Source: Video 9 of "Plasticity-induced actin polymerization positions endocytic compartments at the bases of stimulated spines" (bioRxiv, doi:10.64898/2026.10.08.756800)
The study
The authors apply a plasticity-inducing stimulus (structural long-term potentiation, sLTP) to single spines of cultured rat hippocampal neurons by uncaging MNI-glutamate with a 405 nm laser (0.5 Hz, 2 min, about 1 µm from the spine head), and track endosomes and lysosomes in the dendrite.

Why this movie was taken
It belongs to a set with one movie per compartment marker. Bright puncta are endosomes carrying Rab11-mEmerald, a recycling endosome marker. The neuron also expresses Tractin, an F-actin reporter, whose images are not shown here. Left panel (Pre): before stimulation; right panel (Post): after stimulation. The blue circle marks the uncaging site. The white outline is not explained; it presumably traces the dendrite and its spines. Spinning disk confocal or widefield; imaging is described as 20 frames per second. Clocks start at 0.00 s in each panel and read 19.95 s (Pre) and 18.30 s (Post) at the end; the Pre-to-Post gap is not stated. Scale bar 5 µm.

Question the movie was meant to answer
Does stimulating a spine change the number, position or motion of Rab11 endosomes in the nearby dendrite, and if so, where?

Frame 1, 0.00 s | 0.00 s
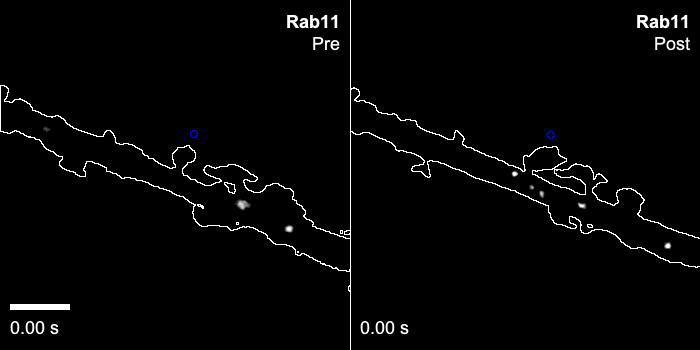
This dendrite of a cultured hippocampal neuron carries actin-rich spines, each receiving excitatory input, along a shaft that supplies them with membrane and receptors. Recycling endosomes, marked by Rab11, sort internalized cargo and return it to the surface. Work in other preparations shows that they move on microtubules, can enter spines with the help of actin and myosin V, and supply AMPA receptors and membrane during LTP. Glutamate uncaged beside one spine should open its NMDA receptors, raise calcium and drive actin-based enlargement; the experiment asks whether nearby endosomes respond.

Before stimulation, the shaft beneath the target spine holds no detectable Rab11 endosome. The nearest is an irregular signal about 5 µm away, probably several clustered endosomes or a tubular one, with a compact endosome beyond it and a faint one in the opposite direction. After stimulation, three puncta lie in the shaft within roughly 2 µm of the spine's base, with two more farther along, and none is clearly inside the spine head. The head's outline is also broader, consistent with sLTP growth, though thresholding or refocusing could contribute. Endosomes may have been recruited or retained here, but ordinary traffic during the unstated gap could give the same picture; their motion must now be compared.

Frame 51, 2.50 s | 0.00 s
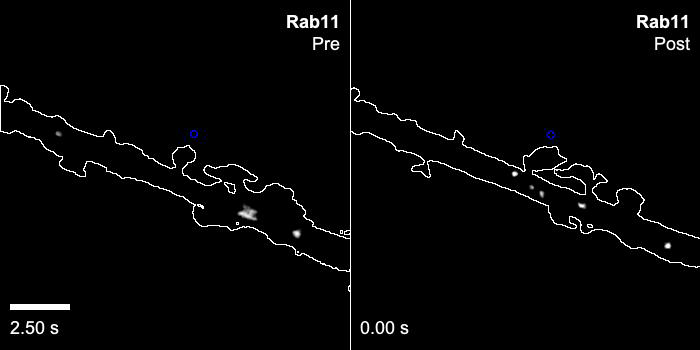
Before any stimulus, recycling endosomes are already moving through this dendrite in both directions. An elongated Rab11 carrier appears beside the compact endosome at about 1.2 s, runs roughly 3 µm along the shaft toward the target spine at about 2 µm/s, then slows and overlaps the irregular cluster by 2.5 s. That speed and straight path fit motor-driven transport on microtubules. Its length of over 1 µm exceeds the blur expected from motion in one exposure, so it is probably a tubule or a short train of vesicles. Whether it fused with the cluster or merely came alongside is unresolved. The faint endosome on the spine's other side moves nearly 2 µm toward the spine, then turns back, while the compact one only shuffles.

No endosome has reached the spine's base, but such speeds could bring one there within seconds, so ordinary traffic remains a serious explanation for the post-stimulus positions. The post-stimulus recording is held at 0.00 s, so its endosomes cannot yet be called stationary.

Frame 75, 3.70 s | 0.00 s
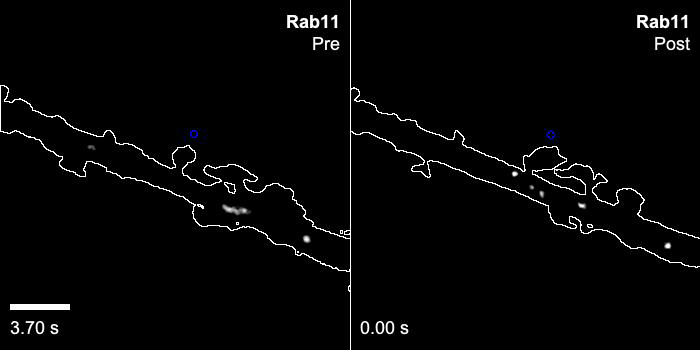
Two recycling endosomes now travel one behind the other toward the target spine. The elongated carrier that came alongside the irregular cluster stays distinguishable from it, slides past it through a bent arrangement at about 3 s and takes the lead. At 3.4 s the two are briefly separated by a nearly dark gap, before the cluster catches up and their ends overlap again as a beaded strand roughly 2.2 µm long, its leading end more than 1 µm closer to the spine. The gap and the carrier's unchanged rod shape favour two carriers, probably pulled by motors on neighbouring microtubules, over one tubule being drawn out. Brief contact or a connection too thin to see remains possible.

The faint endosome on the other side turns again and runs about 3 µm toward the spine at 2–3 µm/s, while the compact one, which previously only shuffled, moves about 1 µm away. Opposite movements argue against drift of the whole dendrite and for independent transport of each endosome. Unstimulated traffic is thus already converging on this spine from both sides, though nothing has reached its base. The post-stimulus recording remains at 0.00 s.

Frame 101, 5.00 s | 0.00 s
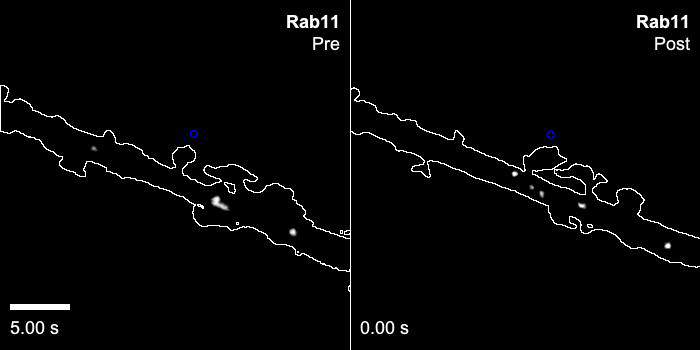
The two recycling endosomes nearest the target spine change places while both move toward it. The trailing cluster bends and brightens by about 3.9 s, lies beside the elongated carrier by 4.2 s, then slides past it to become the leading end by 5.0 s, more compact than before. The elongated carrier stays visible as a rod through most of this overlap. Having been briefly apart at 3.4 s, they are best read as separate carriers overtaking one another, with motors probably on neighbouring microtubules; a transient membrane contact is not excluded. Together they shorten to about 1.6 µm, and their front advances roughly 1 µm.

The compact endosome pauses until about 4.4 s, then reverses its earlier outward run and travels just over 1 µm toward the spine at about 2 µm/s. Such an abrupt switch suggests changing motor engagement. The faint endosome has nearly stopped, so transport is intermittent. Without stimulation, the leading carrier is still over 3 µm from the spine's base; post-stimulus motion remains unseen.

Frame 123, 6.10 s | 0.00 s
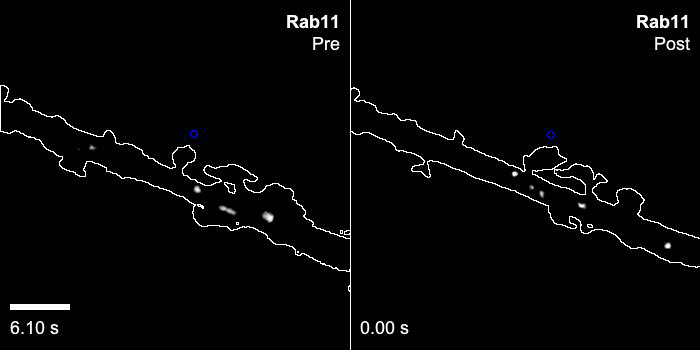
The two recycling endosomes nearest the target spine part company and move in opposite directions. The former cluster, now a round carrier, pulls ahead of the elongated one, touching it until about 5.6 s, with a clear gap by 5.8 s. It covers nearly 2 µm in this interval at a steady pace, while the elongated carrier reverses after 5.8 s and runs about 1 µm away from the spine at roughly 3 µm/s. Since the two were already apart briefly at 3.4 s, this is most simply two carriers separating after an encounter, each on its own motors or microtubule. Fission of a newly fused compartment would need an unseen fusion first, but exchange of membrane during contact cannot be judged here.

The compact endosome extends its run by about 2.5 µm toward the spine, slowing near the end, while the faint one barely moves.

The round carrier is now within roughly 2 µm of the spine's base. Unstimulated traffic can therefore place an endosome about where some post-stimulus puncta lie, so a position alone is weak evidence for recruitment; dwell time and number matter more. Post-stimulus motion is still not shown.

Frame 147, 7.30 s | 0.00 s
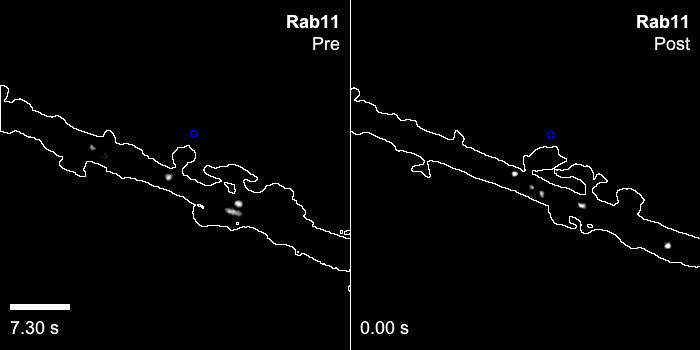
The leading recycling endosome passes straight under the unstimulated spine without stopping or entering it. The round carrier keeps a steady pace of about 2 µm/s, crosses below the spine's base at roughly 6.7–6.9 s and is about 1 µm beyond it by 7.3 s. Its motor run continues uninterrupted, so nothing here suggests capture at this resting spine. This is one passage only, but it provides a useful baseline: if stimulation retains endosomes, carriers should slow, pause or turn in at this place.

The compact endosome pauses until about 6.3 s, then runs some 2.5 µm toward the spine, coming alongside the nearly stalled elongated carrier. They remain separable across the shaft's width, so they probably use different microtubules rather than fusing. On the spine's other side, a barely detectable carrier seems to overlap the faint endosome at about 6.3 s and emerge on its spine-facing side; its signal is too weak to exclude a fragment of that endosome. Post-stimulus motion is still not shown.

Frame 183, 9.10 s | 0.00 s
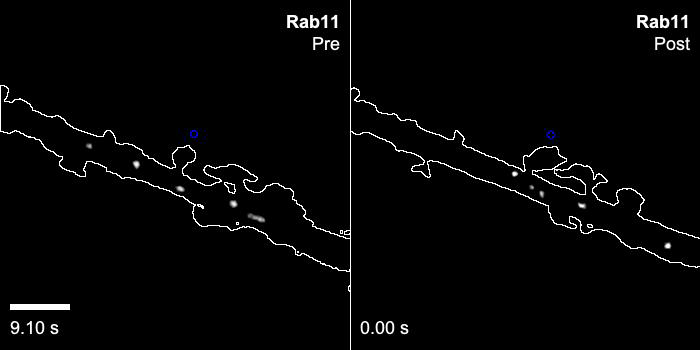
Two recycling endosomes meet head-on and pass each other in the unstimulated shaft. The barely detectable carrier runs nearly 7 µm toward the spine at close to 4 µm/s, the fastest sustained run so far. It overlaps the outbound round carrier at about 8.2 s and is past it by 8.5 s. Each keeps its direction and side of the shaft, so they probably use separate microtubule tracks. The inbound carrier becomes brighter than the faint endosome it emerged from, making a small fragment unlikely; it probably moved into focus rather than gaining Rab11.

By 9.1 s it lies in the shaft below the spine's base, having shown no clear slowing on its approach, while the round carrier slows modestly. The elongated carrier, stalled until about 8.5 s, resumes its run about 2 µm away from the spine; the compact endosome mostly hovers.

A second endosome has thus reached this resting spine within about 2.5 s of the first, raising the baseline for chance encounters. Post-stimulus motion is still not shown.

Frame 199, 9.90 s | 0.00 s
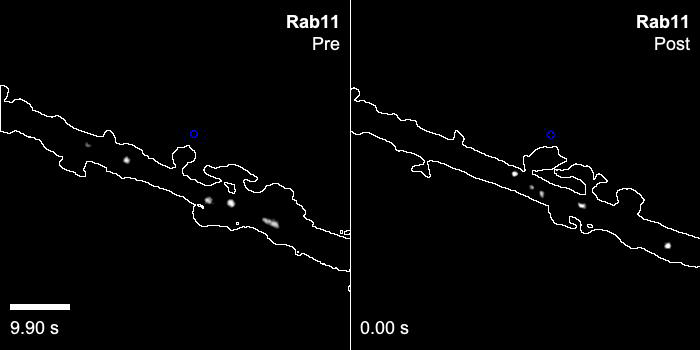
The second recycling endosome also passes the unstimulated spine without being captured. The inbound carrier, which lay below the spine's base at 9.1 s, keeps running along the shaft at about 3 µm/s, only modestly slower than its approach, and covers roughly 2.5 µm without pausing or turning toward the spine neck. With the round carrier's earlier passage the other way, both directions of traffic have now gone through here uninterrupted. Two passages are few, but they suggest that this resting spine offers no strong stop signal to microtubule motors.

Transport remains independent elsewhere. The round carrier slows to about 1 µm/s, with brief hesitations, now well past the spine, so its slowing is not tied to the spine's base. The elongated carrier continues another 1.2 µm or so away, while the compact endosome hovers and the inbound carrier closes to within about 2 µm of it. No endosome now lies directly beneath the spine. Post-stimulus motion is still not shown.

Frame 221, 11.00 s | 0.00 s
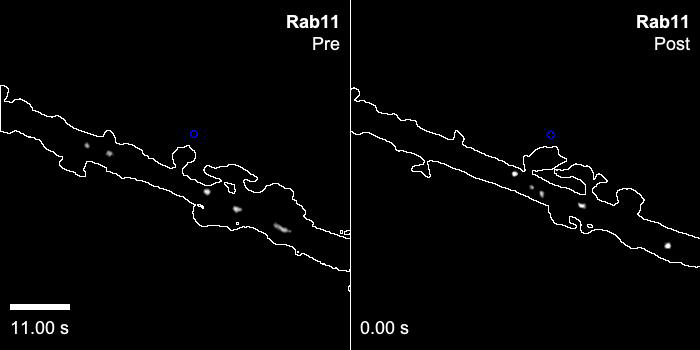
Two recycling endosomes have met head-on and passed each other again, both slowing as they met. The carrier that ran past the target spine comes alongside the compact endosome at about 10.1–10.2 s. It nearly stalls, then continues away at about 2 µm/s, while the compact endosome leaves its hover and travels just over 2 µm toward the spine. They stay about 0.5 µm apart across the shaft and keep their relative brightness, which favours passing on separate microtubules over rebounding or fusion. The slowing may reflect crowding, but coincidence is possible.

The elongated carrier stops near 10.4 s, backs up about 1 µm, then turns outward again by 11.0 s, suggesting competition between opposing motors. The round carrier continues at roughly 1.5 µm/s toward the stationary faint endosome.

Pausing therefore occurs in unstimulated shaft away from the target spine. The compact endosome is now 2–3 µm from its base and could provide a third passage. Post-stimulus motion is still not shown.

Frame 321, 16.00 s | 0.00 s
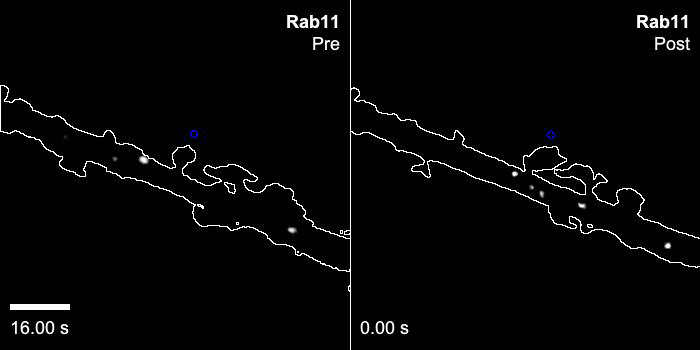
A third recycling endosome passes the unstimulated spine, then lingers just beyond it. The compact endosome accelerates to just over 2 µm/s, passes beneath the spine's base at about 12.6 s without entering, then makes almost no net progress from 13.5 to 14.4 s, a little over 2 µm past it. It advances less than 1 µm farther along the spine-side edge of the shaft and stops again, about 3 µm from the base. Its late brightening could be refocusing. Motor detachment, opposing motors or local obstruction could explain these stops; all can occur without stimulation, so a brief dwell near a spine is not proof of recruitment.

The round and faint endosomes overlap near 12.6 s, then separate. One runs toward the spine until about 15.2 s and turns back, but rebound and passing cannot be distinguished. On the other side, the elongated carrier is no longer distinct by 11.8 s, perhaps defocused or merged; the remaining carrier stalls, reverses and runs outward again. Post-stimulus motion is still not shown.

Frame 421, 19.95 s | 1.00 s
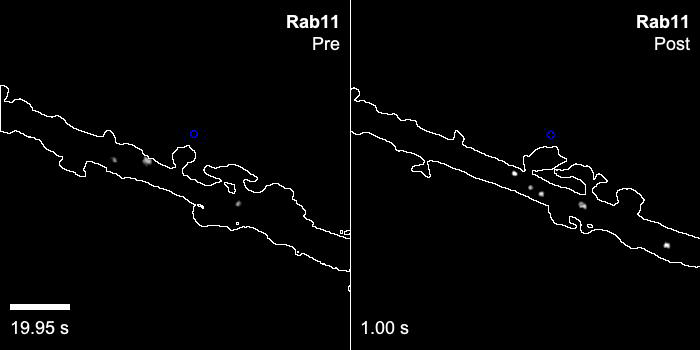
The first second after stimulation suggests that recycling endosomes have become largely immobile. All five stay within about 0.2 µm of where they began, both the three beneath the target spine and one more than 10 µm away, whereas unstimulated carriers ran at 2–4 µm/s. Calcium-triggered motor release or tethering to actin could hold them near the spine. The stalled distant endosome may reflect wider calcium spread or an ordinary pause. Laser damage is less likely, since in this study's mock movie without caged glutamate Rab4 endosomes keep running past the irradiated site. One second is still no longer than pauses already seen before stimulation.

The unstimulated recording ends with traffic still active. The compact endosome returns toward the resting spine, hovers about 1–1.8 µm from its base from 17.4 to 19.4 s, then retreats about 1 µm without entering. On the spine's other side, the remaining carrier reverses after 16.8 s and runs nearly 7 µm inward. A resting spine thus hosts a close dwell of about 2 s, and since passing at 12.6 s the compact endosome has never gone much beyond 3 µm. It wandered back and forth throughout, so stillness may distinguish the stimulated state better than time spent nearby.

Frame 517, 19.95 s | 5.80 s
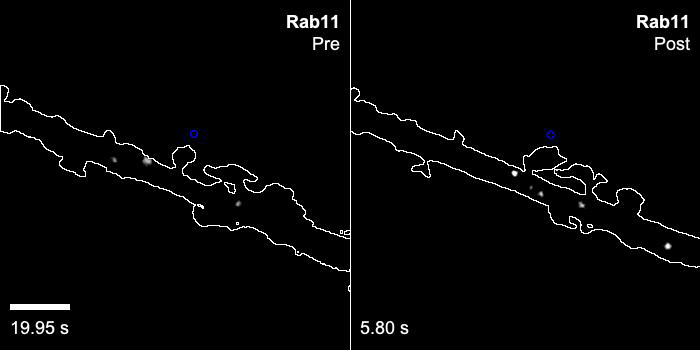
Recycling endosomes remain parked after stimulation, now for almost 6 s. All five stay within about 0.2 µm of their starting points, with no runs or net drift. The three beneath the target spine have outlasted the close dwell of about 2 s seen before stimulation, and they do so without the wandering of the endosome that lingered within 3 µm of the resting spine for over 7 s. This strengthens the case for retention there.

A pause this long is not unique, since the faint endosome stalled for several seconds in the resting shaft. What differs is that every visible endosome is stopped together and no other detectable carrier crosses the segment. Such tight confinement probably means they are held, by actin, anchoring proteins or stalled motors, because a freely released vesicle would be expected to wander further. In resting neurons, lysosomes stall at actin patches near spine bases, with myosin Va as one tether (PMC6669925), so a similar hold on recycling endosomes is plausible.

The arrest includes the endosome more than 10 µm away, which a spine-specific trap cannot explain; widespread calcium entry or an ordinary pause could. The endosome nearest to the spine-base trio has meanwhile lost about a quarter of its signal, through focus or loss of Rab11, while the brightest of the three holds steady. None enters the spine head, so any delivery would have to come from the shaft or neck base.

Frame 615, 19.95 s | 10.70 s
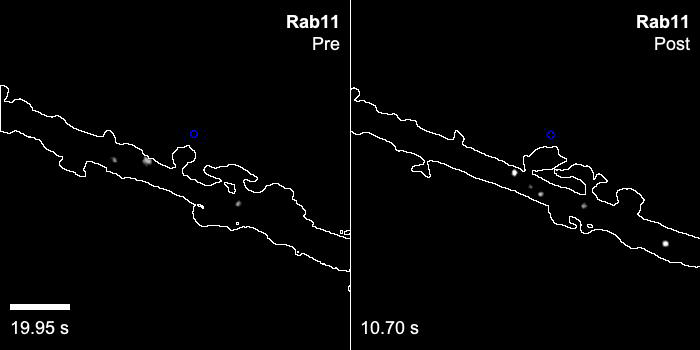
The recycling endosomes stay arrested beneath the stimulated spine, now for almost 11 s. All three remain within about 0.2 µm of their earlier places; their changes in shape are no more than flicker. None turns into the neck, and no other carrier is seen passing. Before stimulation one endosome also lingered for over 7 s within about 3 µm of this spine, but it kept shifting by 1–2 µm; the stronger contrast is therefore how tightly these are held, not simply how long they stay.

The two endosomes farther along the shaft are slightly looser. The most distant one shifts about 0.3 µm toward the spine by 7.4 s and keeps its new position, while its neighbour creeps a similar distance the opposite way, mostly late. Opposite directions rule out simple drift of the dendrite. Such small steps could be slack in a tether, brief motor engagement or movement of the surrounding cytoskeleton; they are not the long microtubule runs seen before stimulation.

That neighbour has also dimmed to about half its starting signal, while the brightest endosome at the spine's base is unchanged, so general bleaching is unlikely; slow loss of focus, or shedding of Rab11 membrane, could explain it. The looser motion hints at a firmer hold near the spine, perhaps through actin, but the difference is small and rests on two endosomes.

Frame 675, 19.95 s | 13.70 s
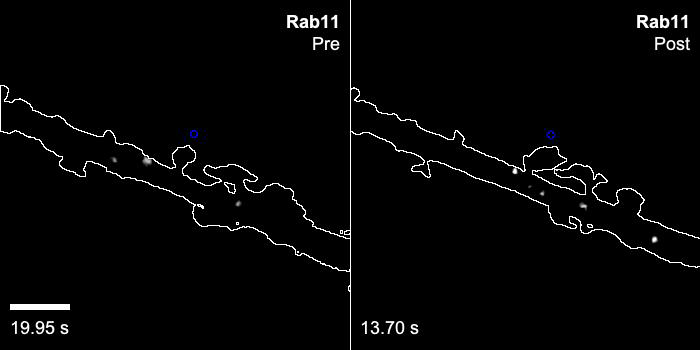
Transport resumes partially, but only far from the stimulated spine. The most distant recycling endosome, which had shifted just 0.3 µm earlier, moves about 0.8 µm along the shaft toward the spine between 10.7 and 12.2 s, then nearly stops, still more than 10 µm away. At roughly 0.5 µm/s, this is slower than the 2–4 µm/s runs at rest. It could be a brief, loaded or opposed motor run on a microtubule, or pulling by the surrounding cytoskeleton.

The three endosomes beneath the spine stay within about 0.2 µm of their places, now for almost 14 s, and none enters the neck. The endosome between them and the mover changes shape without travelling, perhaps a tubule or an unresolved pair shifting.

A complete dendrite-wide transport block, including from light damage, is now less likely, and the firmer hold near the spine gains support. One short run cannot establish spine-specific trapping, and its direction toward the spine may be chance.

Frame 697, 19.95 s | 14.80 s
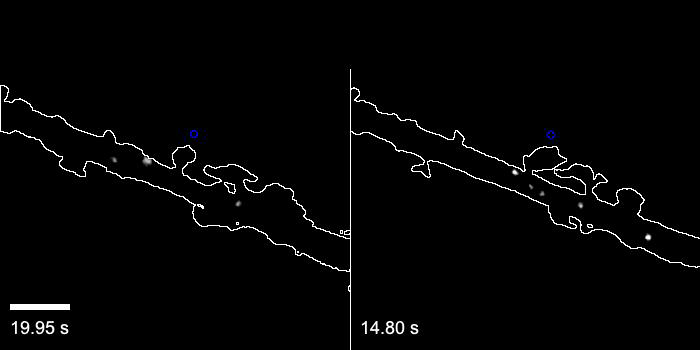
The most distant recycling endosome takes a second short step toward the stimulated spine, so its transport has resumed intermittently. It holds still until about 14.5 s, then moves roughly 0.5 µm in 0.3 s, close to 2 µm/s and still about 11 µm away. A pause followed by a fast step in the same direction fits a motor re-engaging on a microtubule. The speed already reaches the lower end of the resting range, although the distance covered so far is much shorter than the resting runs. This further weakens a complete transport block.

Its neighbour changes from an elongated form to a compact one by 14.2 s, then shifts about 0.2 µm toward the spine, partly undoing its earlier outward creep. A tubule retracting or turning, or two vesicles closing up, could explain this.

The three endosomes beneath the spine remain in place for almost 15 s, and none enters the neck. The contrast favours firmer holding there, but still rests on few endosomes.

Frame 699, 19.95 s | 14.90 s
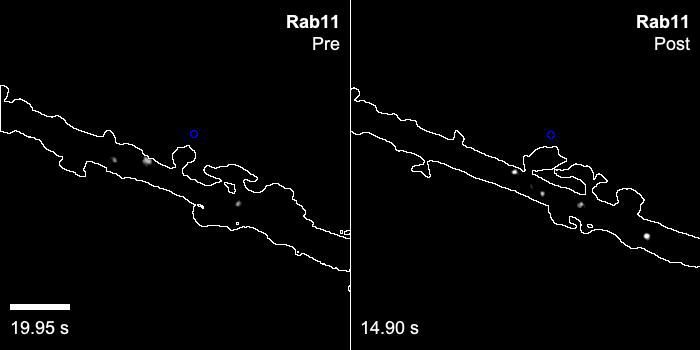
The recycling endosomes do not visibly change state in this 0.1 s, so the arrest beneath the stimulated spine still holds at almost 15 s. All three stay in place and none enters the neck. The middle one dims until it is barely detectable without moving. One dim frame is within its usual flicker and more likely reflects focus or noise than fusion or loss of Rab11; only lasting disappearance would suggest otherwise.

The most distant endosome shifts another 0.1–0.2 µm toward the spine. This would fit its latest motor-driven step continuing, but a shift this small could also be position error. Its neighbour broadens again without travelling, so its recent compaction was not lasting, as expected of a flexible tubule or two vesicles too close to resolve. Neither change alters the case for firmer holding near the spine.

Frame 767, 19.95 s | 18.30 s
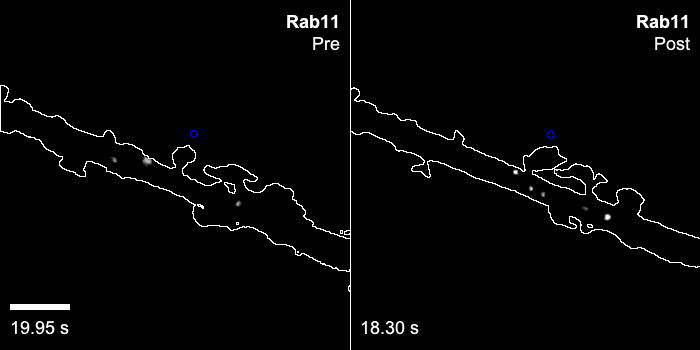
Microtubule transport toward the stimulated spine has recovered to nearly its resting pace, at least for one recycling endosome. The most distant one travels about 3.6 µm along the shaft, moving near 1 µm/s at first and about 2 µm/s between 16.0 and 17.2 s. A motor run best explains this, and light damage severe enough to stop all transport is now unlikely. The endosome then slows to a crawl 7–8 µm from the spine, about 2 µm short of its neighbour. Crowding or a weakened motor could be responsible.

That neighbour continues a fade that began early in this recording, down to about a fifth of its starting signal, and shifts about 0.4 µm away from the spine, mostly after 17.2 s. The brightest endosomes keep their signal, so bleaching is not the cause; it may be leaving focus or losing Rab11 membrane, which this movie cannot separate.

The three endosomes beneath the spine stay within about 0.2 µm for the full 18.3 s, and the middle one's brightening confirms that its dimming was flicker. None visibly enters the spine. Local holding, perhaps by actin, is now better supported, but the unseen gap and the few endosomes leave stimulus-driven recruitment unproven.

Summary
Recycling endosomes carry internalized receptors and membrane along dendritic microtubules, and other work shows that myosin Vb brings them into spines during chemical LTP (PMC4228833). In the Pre recording (0–19.95 s), Rab11 endosomes ran both ways at about 2–4 µm/s, with pauses and reversals that suggest changing motor engagement. Three passed beneath the target spine (about 6.8, 9.1 and 12.6 s) without entering. The third then wandered within about 3 µm of its base to the end, hovering within 1.8 µm for about 2 s (17.4–19.4 s).

In the Post recording, three endosomes already lay in the shaft within about 2 µm of the spine's base. They stayed within about 0.2 µm to the end (19.9 s), and none visibly entered the spine. The most distant endosome was nearly still until about 10.7 s, then moved in steps toward the spine, reaching about 2 µm/s (14.5–14.8 and 16.0–17.2 s). Its neighbour faded to below a fifth of its starting signal without travelling far. Local holding, perhaps by actin or stalled motors, fits the spine-base endosomes best. The broader spine outline is consistent with sLTP growth.

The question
The movie answers partly. Motion near the spine clearly differs: endosomes passed beneath it or wandered near it before stimulation (Pre 6.10–19.95 s), but three stayed still there afterward (Post 0.00–19.9 s). Position also differs, with none beneath the spine at Pre 0.00 s and three at Post 0.00 s, all in the shaft rather than the spine head. Total number shows no convincing change: about five are resolved at Pre 11.00 s and five after stimulation. The arrivals fell in the unseen gap, so recruitment cannot be separated from chance arrival followed by holding.

The study's other movies help. In its other Rab11 movie (Video 4), endosomes near the stimulated spine are also still afterward while others farther away run. In the mock movie (Video 6, laser without caged glutamate), Rab4 endosomes still run past the site, so light alone is an unlikely cause. But in Video 4 an endosome also parked about 2–3 µm from the target spine for some 14 s before stimulation, so stillness alone does not prove a response. One dendrite, few endosomes and no Rab11 mock control shown leave causation open here.

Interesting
1. Endosomes were initially all still, but only the farthest resumed long-range movement. This could mean firmer holding near the spine, with the distant one either recovering from a dendritic calcium rise or ending an ordinary pause. Low confidence, since one endosome ran. In resting neurons, actin patches at spine bases stall lysosomes (PMC6669925). Test with calcium imaging, longer recordings, Rab11 mock controls and actin depolymerization.

2. Endosomes met head-on before stimulation and passed about 0.5 µm apart or less, sometimes slowing (8.2–8.5 and 10.1–10.2 s). Separate microtubules probably carry opposing traffic, and crowding may cause pauses. Moderate confidence in passing, low in crowding. Test with labelled microtubules, super-resolution tracking and many encounters.

3. An elongated carrier joined an irregular Rab11 cluster (2.0 s), took the lead, was briefly separated from it (3.4 s), was overtaken and then left in the opposite direction (5.8 s), while the cluster became a round carrier. This is probably an encounter of two carriers on neighbouring tracks; membrane exchange during contact is possible. Moderate confidence in two carriers, low in any exchange. Test with two-colour or photoactivated membrane cargo and faster super-resolution imaging.

